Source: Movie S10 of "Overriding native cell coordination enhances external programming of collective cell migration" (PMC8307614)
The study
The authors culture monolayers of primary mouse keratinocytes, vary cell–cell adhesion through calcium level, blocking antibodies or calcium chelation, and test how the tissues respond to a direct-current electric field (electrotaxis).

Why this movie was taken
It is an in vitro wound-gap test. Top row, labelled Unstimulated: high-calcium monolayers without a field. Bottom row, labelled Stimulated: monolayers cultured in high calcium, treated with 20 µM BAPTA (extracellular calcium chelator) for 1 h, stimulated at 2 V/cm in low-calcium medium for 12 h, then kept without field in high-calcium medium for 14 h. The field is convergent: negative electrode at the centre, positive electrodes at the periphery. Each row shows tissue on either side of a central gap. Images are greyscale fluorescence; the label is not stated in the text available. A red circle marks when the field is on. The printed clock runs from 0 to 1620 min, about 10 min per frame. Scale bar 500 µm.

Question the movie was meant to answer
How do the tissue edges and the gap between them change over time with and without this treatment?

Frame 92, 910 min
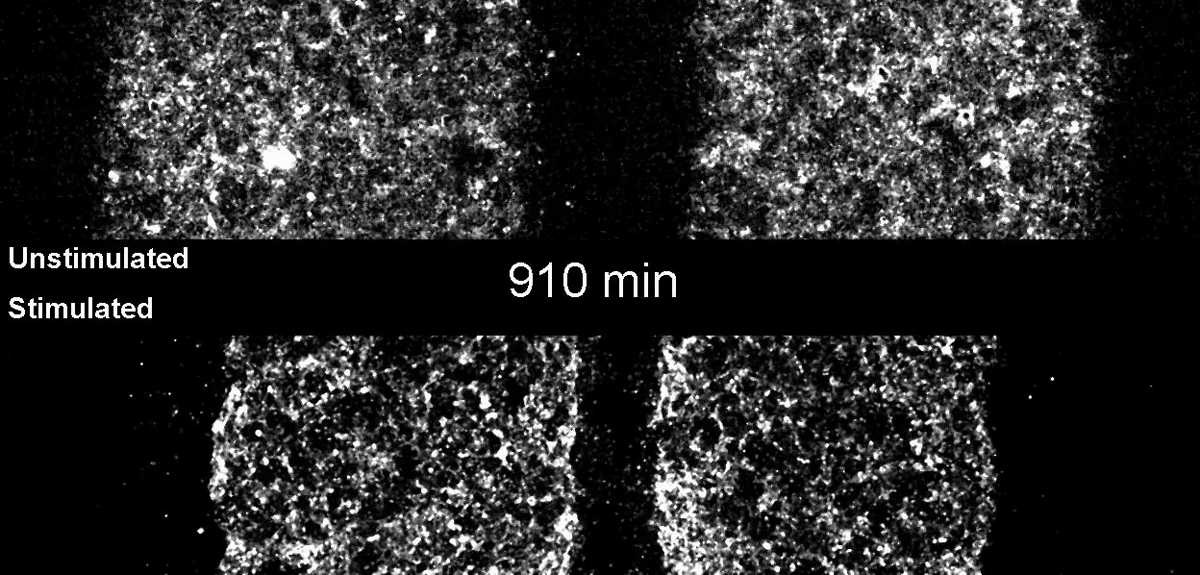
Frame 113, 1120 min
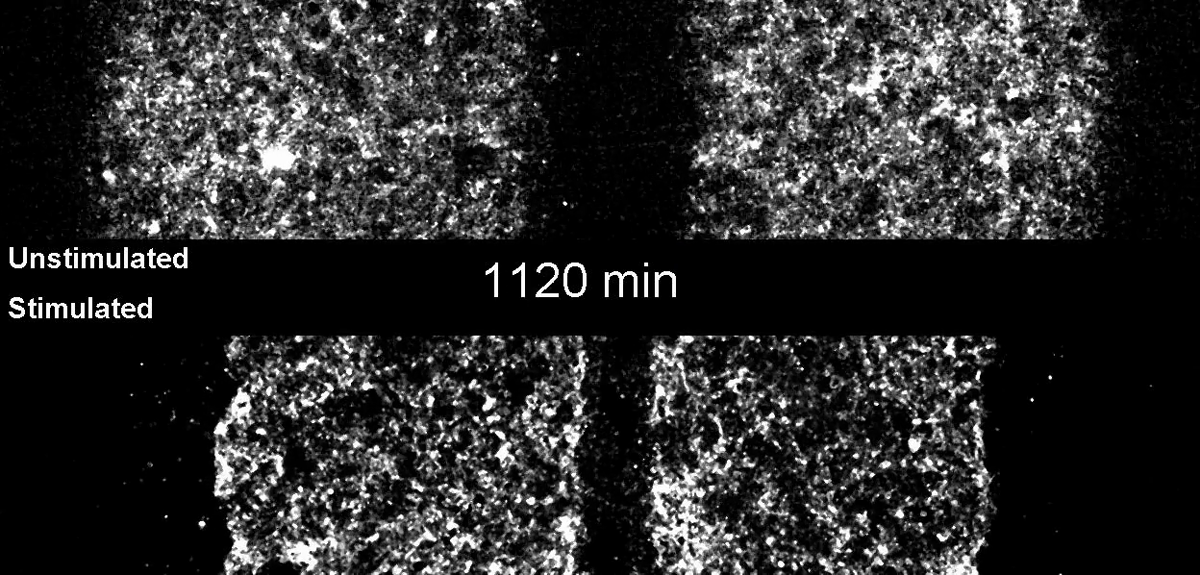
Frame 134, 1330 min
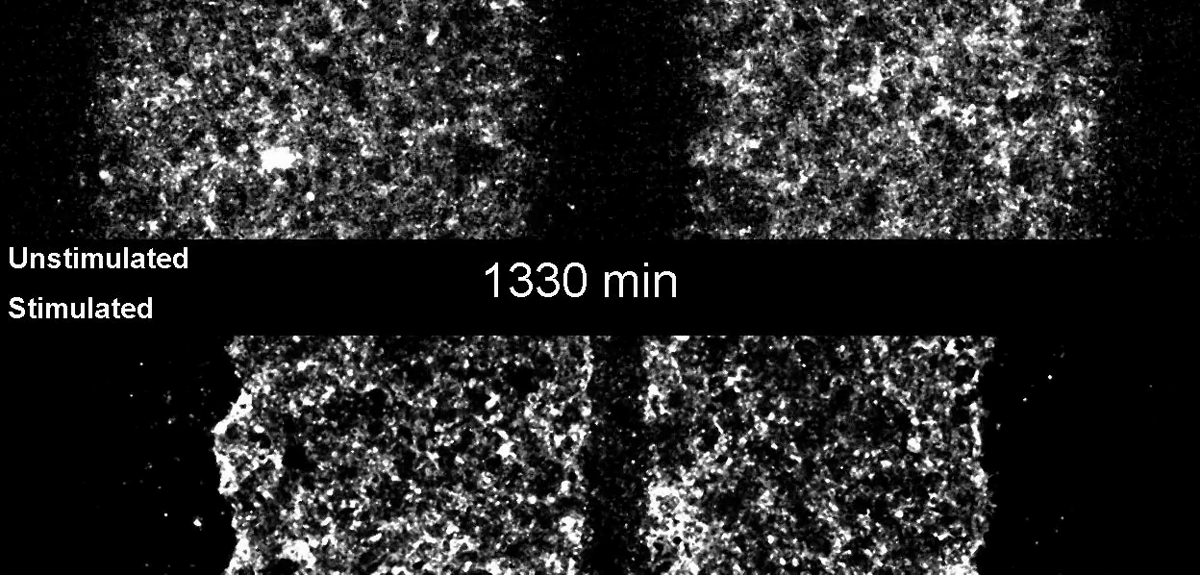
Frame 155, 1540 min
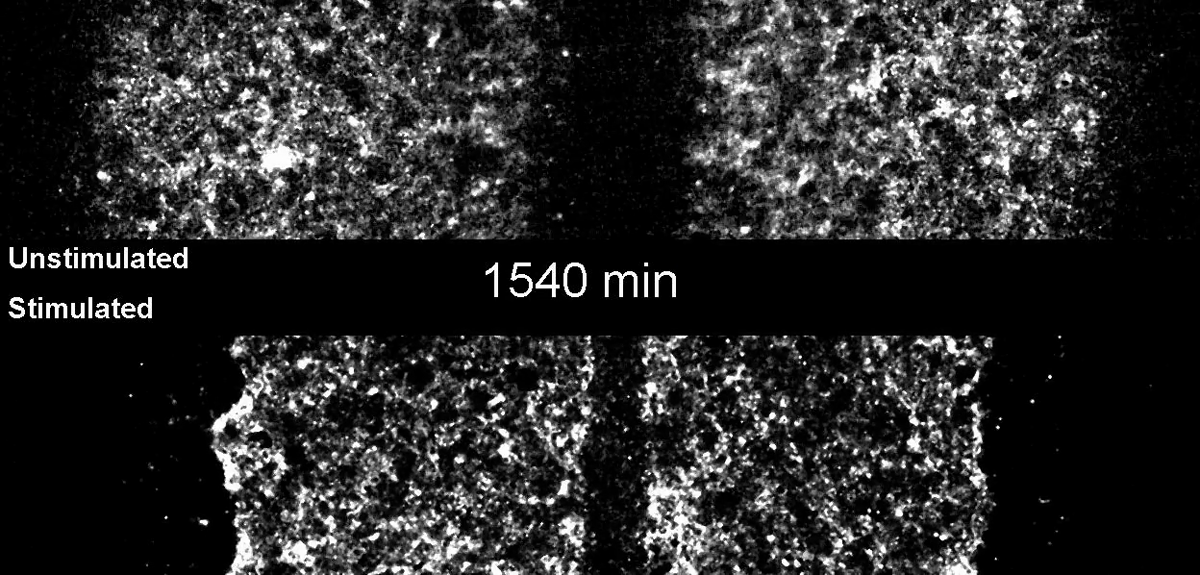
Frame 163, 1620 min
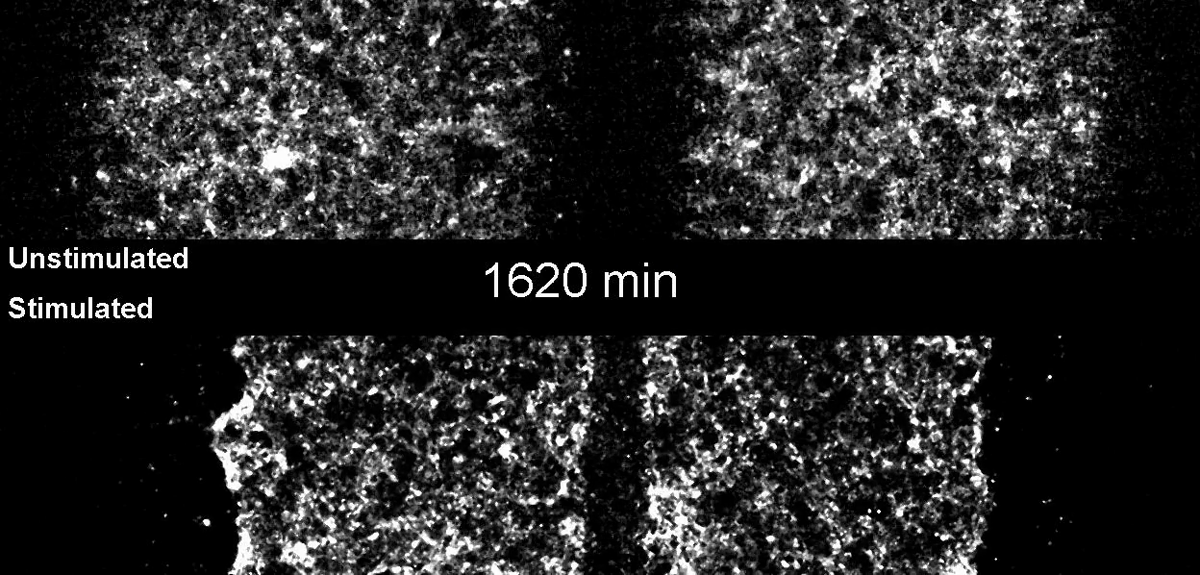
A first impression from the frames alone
Bulk transport stops with the field, but the edges stay asymmetric: fronts creep and shed a dim layer, rears never respread. Seen: interior cells stop within about 20 to 30 min of switch-off. Over the next hours the fronts creep inward and dim granular material spreads ahead of them. The rears, which also face free space, stay sharp and do not advance for 14 h. All control edges become fringed and creep outward. Established: an epithelial edge facing free space normally sends out lamellipodia, and the ground behind these rears was recently covered by the same cells, so bare matrix alone should not prevent respreading. Inference: deep cells keep little directional memory, while border cells may keep a lasting front or rear identity imposed by 12 h of field. Rear matrix or integrin depletion, anode-side chemistry, a contractile border, or factors concentrated in the narrow gap could also explain it.

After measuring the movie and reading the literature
Pushed skin sheets: fronts regrow, rears lag
After the electric field that drove two skin-cell sheets together was switched off, the sheets stopped within about half an hour and only their front edges visibly kept spreading, but in the one companion movie of a single sheet the rear edge restarted after about four hours, so a lasting front-or-rear identity is not supported.

What cannot be tested comes first: Movie S10 has no phase or membrane view, so undyed cells beyond its rears cannot be excluded, and no tissue had 12 h of field without a partner.

The observation itself is in the pixels. In the one convergent pair, interior cells lose their drive 20-30 min after the field ends. Over the next 13 h, 2 of 2 bright fronts creep inward by about 12 px, and 0 of 2 rears advance outward; they slip about 8 px further inward. Dim granular material fills the gap, from 2.7 to 13.4 grey levels at its middle, while the ring outside the right rear stays nearly empty. All 4 control edges advance. One correction: the dim front layer begins while the field is on, by about frames 53-59.

Movie S9, a single sheet under the same protocol with 8 h of field, suggests what the layer is. A band of EthD-1-positive damaged cells forms at the front and intact cells grow out beyond it. In S10 dye was added only at seeding, new cells lack dye, and images were masked. That the S10 layer is dye-poor outgrowth is an inference.

Does the rear keep a memory of being a rear? S9 argues against it. For about 4 h its front advances about 14 um/h and its rear about zero, with no facing partner. The sides are slow too. The rear then restarts, at about 5 um/h and finally about 11, with 4 of 5 rear bands moving outward, by fingers and lamellae. Against my reading: the rear stays slower than the front until about 11 h after switch-off, matches it in the last window only, and regains less in total (36 against 65 px). One band barely moves. EthD-1-positive area at the rear rises, so continuing damage is a live rival. And S10's rears stay silent for 14 h.

I favour a slow restart of a frayed border over a lasting identity, at about 55%. Cause and mechanism are untested. Masking may hide rear outgrowth in S10, but mask blur alone does not explain a front fringe seen while the gap was wide.

The source paper plots the outcome in Fig. 6B, sharp rears included, without discussing rears in the passages read. The nearest opened paper, on MDCK sheets (PMC8962779), reports trailing-edge recovery in under 30 min with an outward overshoot. What remains new is an hours-long rear lag in keratinocytes, in 3 rears from 2 movies. Interest is modest.

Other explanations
1. Lasting front/rear identity set by 12 h of field (about 10%). For: 2 of 2 S10 rears do not advance for 14 h. Against: the S9 rear reverses (4 of 5 bands) and the sides lag too [34]. The longer field in S10 leaves it open.
2. Mask, dye dilution and contrast as the whole explanation (about 15%). For: masking by blur and threshold and intensity boosting [16]; near-zero background in the stimulated row [17]; a blur mask could favour a narrow gap. Against: front fringe exceeds rear fringe while the gap is about 110 px [33]; S9 phase shows an early asymmetry [34].
3. Damaged border, residual debris, or matrix/integrin depletion behind the rear (about 15%). For: scattered cells and smooth concave arcs at the S9 rear [11]; scalloped left rear in S10 [7]; EthD-1-positive pixels in the S9 rear zone rise from 503 (frame 60) to 1391 (frame 139) [38], which may mean continuing damage there. Against: cells do later spread onto the vacated strip in S9; sides lag too. No molecular test exists.
4. Factors in the narrow gap or contact between partners (about 5%). Against: S9 has no partner and its front still spreads first [34].

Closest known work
Nearest: PMC8962779 (opened by passages; MDCK, 3 h field, 6 h after). Same: driven speed is lost fast and the aftermath depends on which edge. Different: MDCK leading and trailing edges return to control growth in <30 min, with an outward trailing overshoot; side edges recoil and the bulk keeps directional memory. Left as new here: an hours-long rear (and side) lag in keratinocytes after chelation, in 1 single sheet, with 2 of 2 rears silent for 14 h in the pair.
PMC10925272 (opened by passages): continuum model of collective electrotaxis; trailing and top edges recoil after switch-off, opposite to the rear lag here.
PMC8307614 (source; opened): plots the S10 outcome in Fig. 6B without comment on rears in the passages read.
PMC10365154, PMC10881163, PMC7753989: seen in search only, not opened.

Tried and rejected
Lasting rear identity: weakened by S9 rear recovery in 4 of 5 bands [34]. Mask blur as sole cause: disfavoured, since the front fringe exists with a wide gap [33] and S9 phase shows the lag. Stage drift in S9: 0 to -1 px [24]. Per-row edge finder: failed on the right rear, discarded [28]. Rear EthD-1 spots in S9: centroids shift 3-16 px outward but red area also rises 503 to 1391 px, so not usable as fixed marks [38]. S9 front interior moves backward for about 2 h after switch-off (up to -2.4 px/frame at frame 61, when all zones jump) while the outline grows [38], and the EthD-1 band goes 987->974->1024 px [10]; so front outgrowth is not simple onward motion of the sheet. Two scripts failed on a library argument [17, 18] and were replaced [23, 24].

